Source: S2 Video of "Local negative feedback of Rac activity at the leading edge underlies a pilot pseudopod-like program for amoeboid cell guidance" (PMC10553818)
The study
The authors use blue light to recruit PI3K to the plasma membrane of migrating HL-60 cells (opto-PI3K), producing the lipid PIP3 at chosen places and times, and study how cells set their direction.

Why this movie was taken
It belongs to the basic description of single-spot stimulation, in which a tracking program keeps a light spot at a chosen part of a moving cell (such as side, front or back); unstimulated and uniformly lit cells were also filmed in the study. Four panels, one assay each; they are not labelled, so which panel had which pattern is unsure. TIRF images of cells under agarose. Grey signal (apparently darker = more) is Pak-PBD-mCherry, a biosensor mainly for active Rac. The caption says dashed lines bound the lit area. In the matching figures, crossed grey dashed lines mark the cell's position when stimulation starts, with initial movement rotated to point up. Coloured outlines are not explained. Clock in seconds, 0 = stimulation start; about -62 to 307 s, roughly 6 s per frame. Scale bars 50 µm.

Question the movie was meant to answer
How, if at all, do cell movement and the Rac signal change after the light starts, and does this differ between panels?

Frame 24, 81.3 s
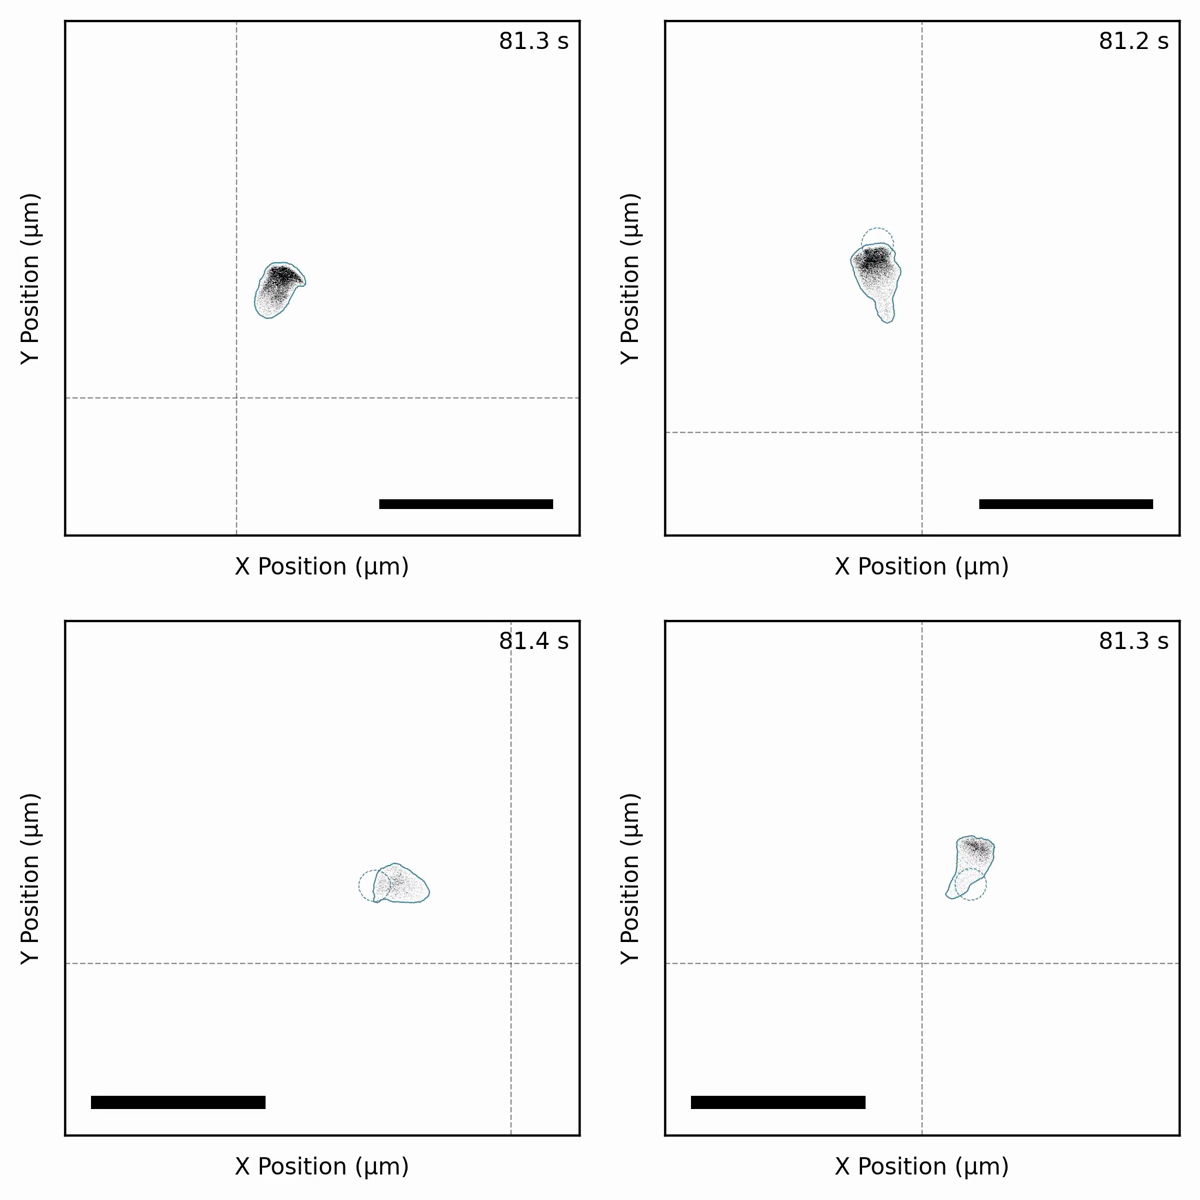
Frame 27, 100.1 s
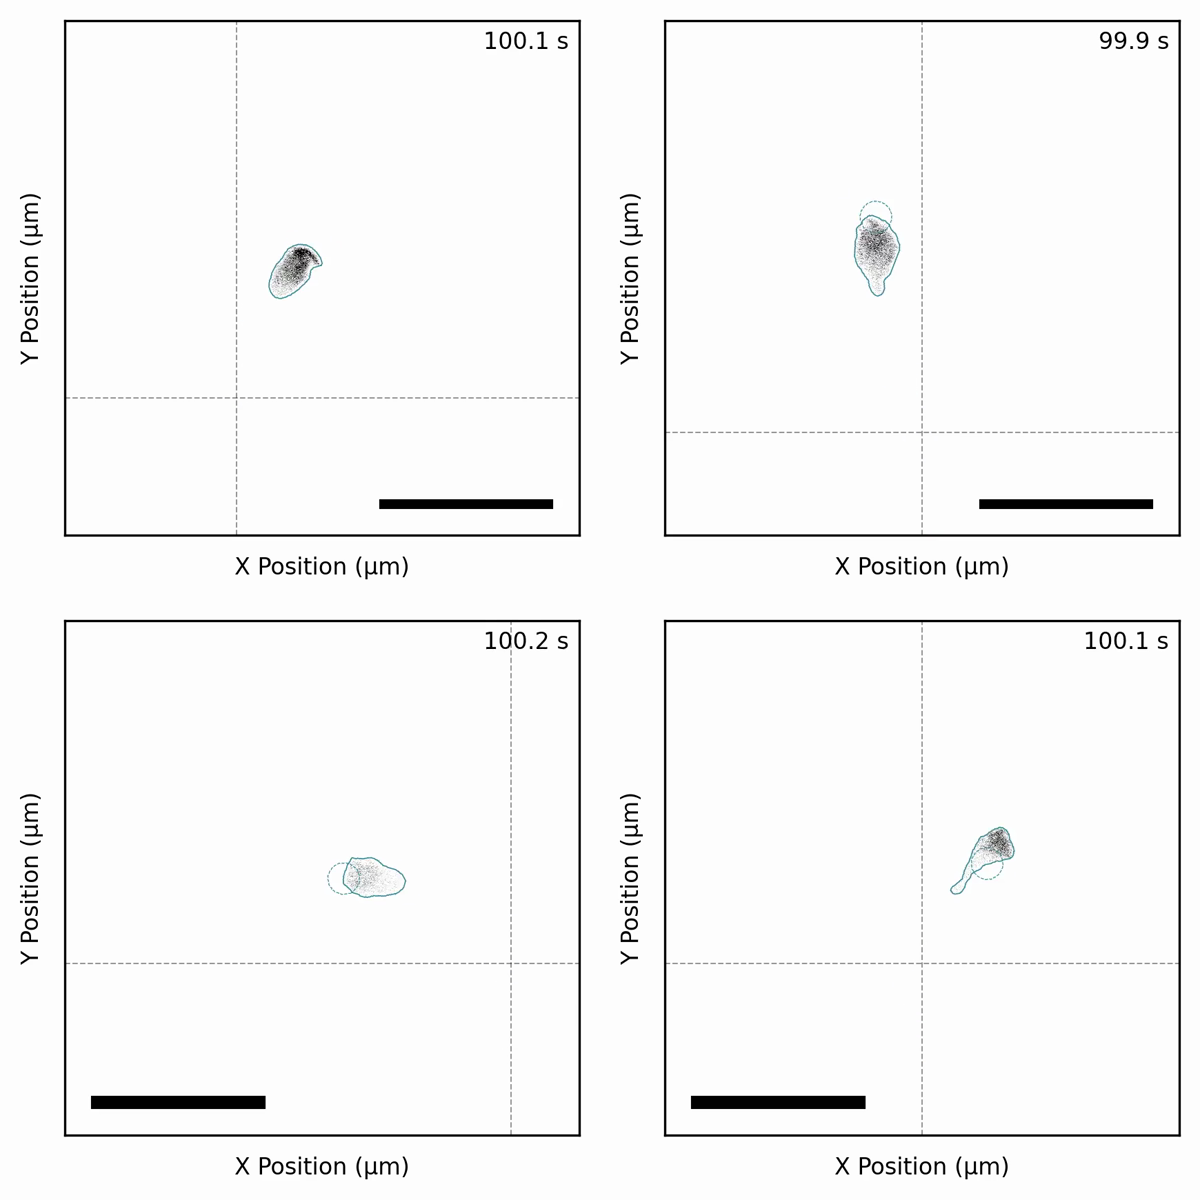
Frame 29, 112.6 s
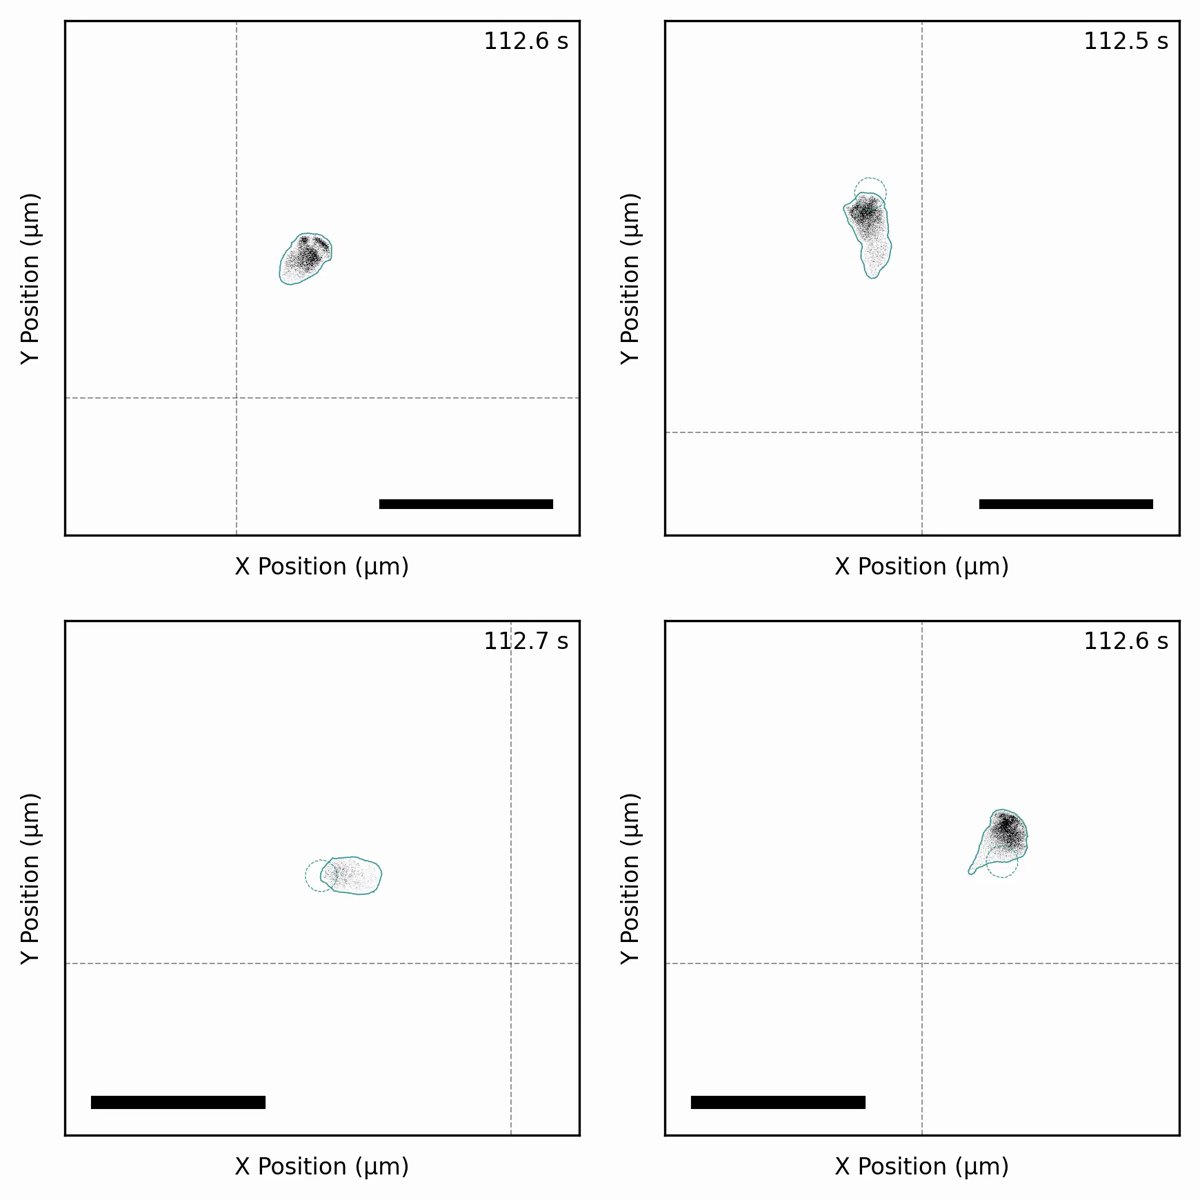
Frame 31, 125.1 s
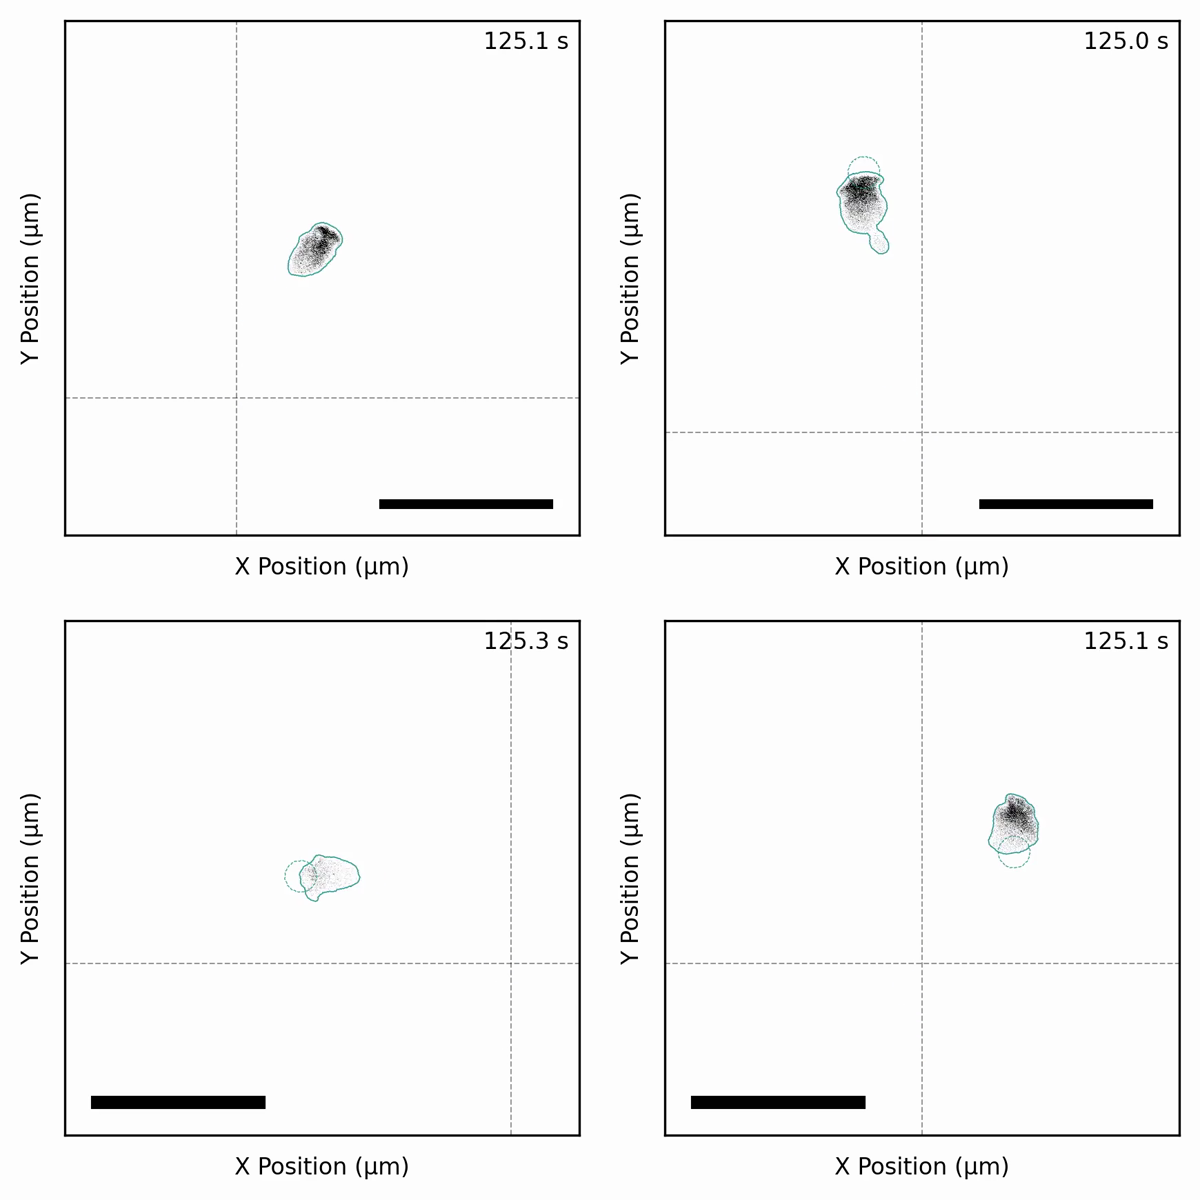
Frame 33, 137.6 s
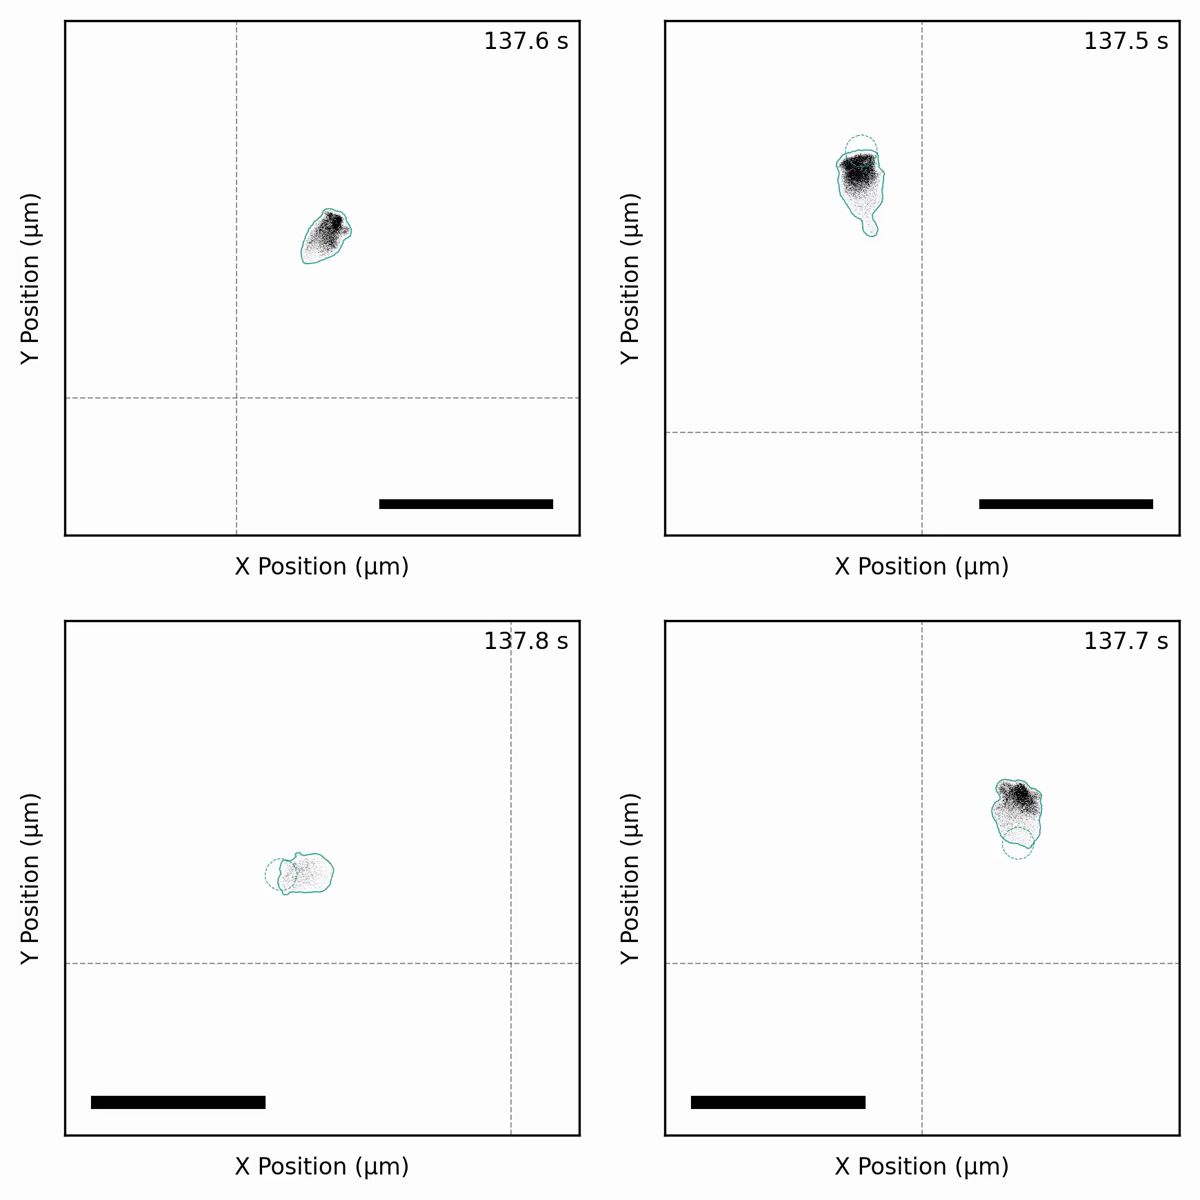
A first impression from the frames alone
One cell makes two turns under the same light: the first is undone back to a course directly away from the spot, the second goes on to a U-turn. Seen: near 94-113 s the front swings about 50° off course, leaving the heading about 130° from the spot direction. By 138 s the cell is back on its original line, pointing away from the light. From about 188-200 s the front swings to the opposite side, reaches about 90° to the original course, and then continues round toward the light. Inference: heading away from the light behaved like a metastable state, because a moderate deviation was corrected instead of being amplified toward the spot. A commitment angle near 90°, or long enough flank exposure, may separate failed from successful turns. Spontaneous veering followed by side-light steering explains this equally well in one cell.

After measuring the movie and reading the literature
Cell lit from behind veers, straightens, then U-turns
One crawling white-blood-cell-like cell lit at its rear drifted about 50° off course, swung back to its first heading and then turned round toward the light; one unlit cell also drifted and recovered, so a single cell cannot show that the light held it on course.

The test that would decide this, turning rate against angle in many rear-lit and unlit cells, could not be run: the movies opened hold one rear-lit cell. What follows is one cell and two events.

The cell does what the first reader described. From about 50 s, under light, its Rac patch drifts clockwise from 90° (away from the light) to 46°, 136° from the spot, at 94-100 s. It returns to about 90° by 131-144 s. From about 170 s the front swings the other way, stalls 100-116° from the spot at 206-244 s, and rotates on to the light by about 280 s. The heading is regained, not the line, which lies 28 µm away.

Does the light-averse heading restore itself? I cannot tell. The one unlit cell, measured the same way, veered 46-49° and came back to 82-85°, so light is not required. A random walk built from that cell's turns gives veers of 40° or more in about half of runs, but a return within 10° in only 12-13% of those, so the full return is possible yet not common by chance. Within the rear-lit cell, drift toward the spot is slightly negative at 135-165° and positive at 110-135°, the order the idea needs, but the negative values are within one standard error of zero. Against a special angle near 90°, the second turn passed 144° and 133° uncorrected and slipped back near 100-116° before completing.

The U-turn itself looks light-driven: no run of the unlit walk turned 150° (0 of 5000 per block length). Before the final swing, Rac on the lit flank exceeded the mirror side by more than 0.2 in three successive frames (231-244 s), never seen in 60 unlit frames. In the failed veer it did not (-0.24 to +0.02 at 88-106 s), though +0.16 appeared at 113 s and weak positives at 169-181 s. Proximity did not decide: the light was nearer the Rac patch in the failed veer. A dip in footprint and Rac at 81-94 s may have helped to end it. Wandering followed by late capture is my inference; PIP3 was not visible.

The paper plots this cell and track in S2C Fig without comment, and its S2D mean rises steadily. The nearest known result is reverting and successful rear-driven reversals of HL60 cells in channels (PMC8595366). What is left as new is both outcomes in one cell under continuous light, which the deposited tracks of 17 cells could test.

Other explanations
1. Metastable heading away from the light, with an unstable angle: about 13%. For: the veer peaked 136° from the spot and was undone, in ~50 s, faster than in the unlit cell; mean drift toward the spot in this cell was negative at 150-165° (-0.17±0.47 °/s) and 135-150° (-0.37±0.50) and positive at 110-135° (+1.35±0.38), the sign order the idea needs. Against: both negative values are within one standard error of zero, from 11 and 6 serially related frames; +0.86±0.27 at 165-181° is partly forced by geometry; the second turn passed the same 144° and 133° uncorrected; a special angle at 90° is unlikely, since the turn stalled at 100-116° and slipped back about 16° yet completed. An unstable angle nearer 120-135° is not excluded.

2. Duration of flank lighting decides: about 20% as a contributor. Under 150° from the spot for about 20 s (94-113 s) in the failed veer, from 181 s onward in the completed turn. Two events in one cell. Distance is disfavoured: spot to Rac centroid 5.1-6.8 µm at 88-106 s in the failed veer, 7.1-9.7 µm at 175-256 s in the completed turn.

3. Partial loss of footprint and Rac ended the first veer: about 25% as a contributor. Timing fits, and the paper says rear-lit cells U-turn or lose the TIRF footprint. Against: movement was already 42° off by 69 s; and Rac signal fell as low again at 275-288 s without a return.

4. Segmentation or rotation artefact: under 5%. Raw frames, Rac direction and movement agree.

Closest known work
Nearest: PMC8595366 (passages opened). HL60 cells in channels with optogenetic receptor stimulation at the rear; strongly polarized rears are refractory; with transient stimulation 7% briefly reversed and then reverted to the original polarity, 6% reversed. Same: failed and successful rear-driven reversals. Differs: one dimension, receptor input, light stopped before the reversion.
PMC10553818 (source, opened): same cell plotted; rear insensitivity discussed.
PMC10150694 (passages opened): late commitment between two fronts; retracting edges refractory.
PMC3110194 (passages opened): uncued microglia tend to turn opposite to their previous turn. Same: veer and counter-turn without a signal. Differs: cell type.
PMC12874148 (passages opened): model of this data set; rear spot gives a U-turn; no critical angle in the passages read.
PMC2668753, PMC3310873: abstract openings only, alternating pseudopods in Dictyostelium.
Left as new: only that a failed turn and a completed one occur in the same cell under continuous rear light in two dimensions, n = 1.

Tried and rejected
'The veer began before the light': withdrawn, within scatter. 'No lit-side Rac at all in the first swing of the second turn': narrowed, weakly positive at 169-181 s. 'Closer light makes the turn succeed': rejected. Colour-only segmentation failed in 14 frames, grey fallback used. In the front-lit and side-lit panels Rac directions were unreliable (weak signal, circle in the mask) and were not used as controls. Turning rate binned by angle: sign order fits the finder, too noisy to count. Random-walk null and unlit asymmetry noise: run, mixed result. S3 and S4 viewed, not tracked: side-targeted and two-spot. S1, S5, S6, S7 videos not opened: not rear stimulation by their captions. Paths in Figs 1C and S2C judged by eye.

